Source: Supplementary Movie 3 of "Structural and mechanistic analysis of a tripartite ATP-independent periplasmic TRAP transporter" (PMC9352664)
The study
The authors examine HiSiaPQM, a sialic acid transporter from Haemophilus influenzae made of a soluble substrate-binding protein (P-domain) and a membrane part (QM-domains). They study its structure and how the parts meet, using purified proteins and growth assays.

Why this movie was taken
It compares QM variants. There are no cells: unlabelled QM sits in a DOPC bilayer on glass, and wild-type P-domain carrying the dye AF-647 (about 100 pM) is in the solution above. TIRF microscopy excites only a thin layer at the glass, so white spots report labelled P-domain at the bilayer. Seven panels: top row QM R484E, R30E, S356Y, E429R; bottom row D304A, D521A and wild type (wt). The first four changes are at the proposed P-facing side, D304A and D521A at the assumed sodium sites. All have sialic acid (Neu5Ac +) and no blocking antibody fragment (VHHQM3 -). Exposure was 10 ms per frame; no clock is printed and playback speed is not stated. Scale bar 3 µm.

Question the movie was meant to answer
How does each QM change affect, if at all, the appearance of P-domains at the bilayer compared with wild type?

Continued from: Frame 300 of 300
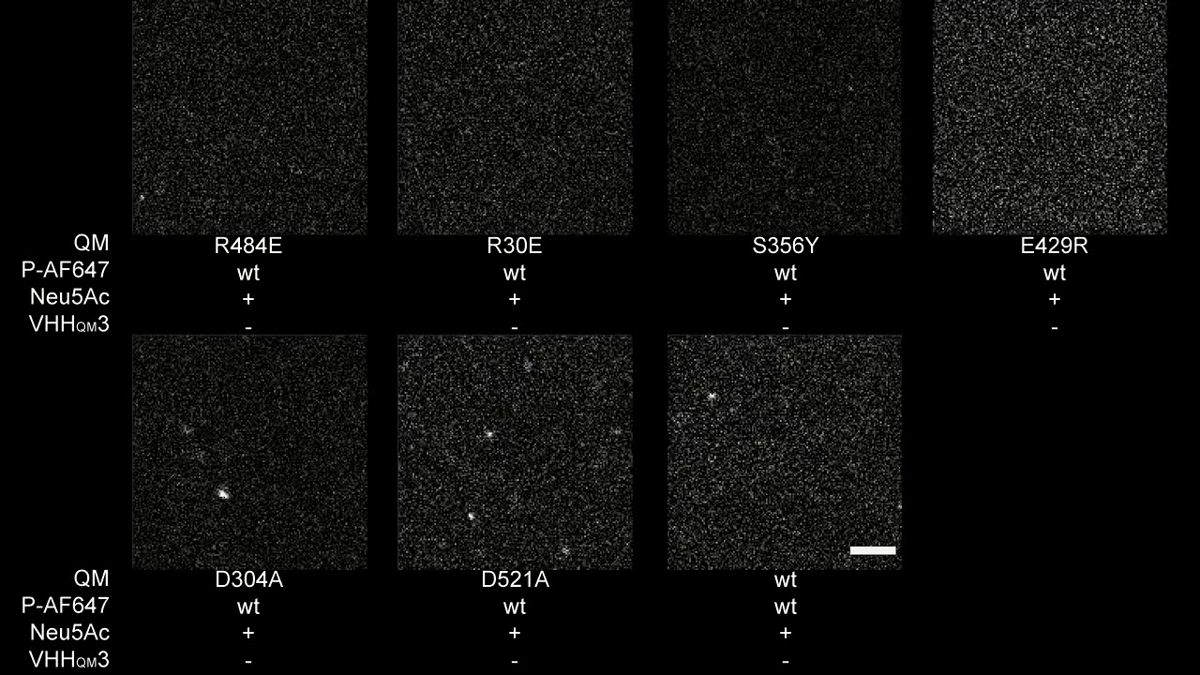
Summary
In *H. influenzae*, P-domain captures sialic acid and delivers it to QM, which imports it using a sodium gradient. This movie shows only P-domain visiting QM bilayers, not transport. If exposures are consecutive, 300 frames span about 3 s.

At frame 1, D304A and D521A held about twenty-five clear P-domains each and wild type about sixteen. R484E and R30E held about one each, S356Y three, and E429R none. Most stayed in place over several exposures, while others appeared or vanished singly through unbinding, bleaching or blinking.

The permissive bilayers thinned: by frame 175 D304A, D521A and wild type each held only a few, and few remained at 300. D304A's probable cluster persisted throughout. On the P-facing variants visits were rare: E429R's clearest lasted about ten exposures (frames 13–22). S356Y had spells of about a dozen (43–56 and 225–237). R484E had two long-lived P-domains, one until frame 31 and one from 119 to the end.

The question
The movie answers partly. R484E, R30E, S356Y and E429R all show far fewer P-domains than wild type. Over the first 50 exposures, clear spots averaged about 21 for D304A, 18 for D521A and 10 for wild type, against 1.3 for S356Y, 0.5 for R484E, 0.1 for R30E and under 0.1 for E429R. None blocks every contact, though R30E and E429R come closest. D304A and D521A gather at least as many as wild type early on, so these presumed sodium-site aspartates seem unnecessary for docking; transport was not tested. From frame 175 the permissive panels are too sparse to rank, and R484E's late signal is a single molecule.

The pattern fits impaired docking at the P-facing side. The companion Supplementary Movie 2 adds controls: counted the same way, clear spots are almost absent early on without QM or with blocking VHHQM3, so most early wild-type spots depend on accessible QM. However, QM density and folding are unseen for these variants, each has one field, and bleaching obscures stay lengths.

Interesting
First, many apparent arrivals return to sites used earlier. Wild type's brightest site of frame 1 shone again around 208–212 and 243–251, D304A sites lost near 50 returned at 81 and 110, and D521A's lower-left site returned at 149 and 300, all within about 0.05 µm. S356Y's spot at 43 was also its brightest site of frame 1. Such matches are far above chance. Dyes recovering from dark states or pinned QM being revisited could both explain them, so spot counts overstate new docking. Labelling QM in a second colour and using a non-blinking dye would test it.

Second, permissive bilayers empty over the movie, as if P-domains accumulated before illumination bleach faster than replacements arrive. Some stays might then outlast the movie. I am moderately confident; lower laser power or spaced exposures should slow the loss per unit time if bleaching drives it.

Third, a few P-domains stay at the bilayer while moving. On R484E one drifted about 3 µm from the lower edge to the left edge between frames 119 and 167, then stayed nearly fixed; on D304A one wandered several micrometres after about 163. Mobile QM or direct lipid binding would explain this. Mobile P-domains at such bilayers were also reported when the P-domain was locked closed, where rapid rebinding was suggested [PMC10774421]. Two molecules make this weak; tracking both partners, with QM-free bilayers and VHHQM3 controls, would test it.

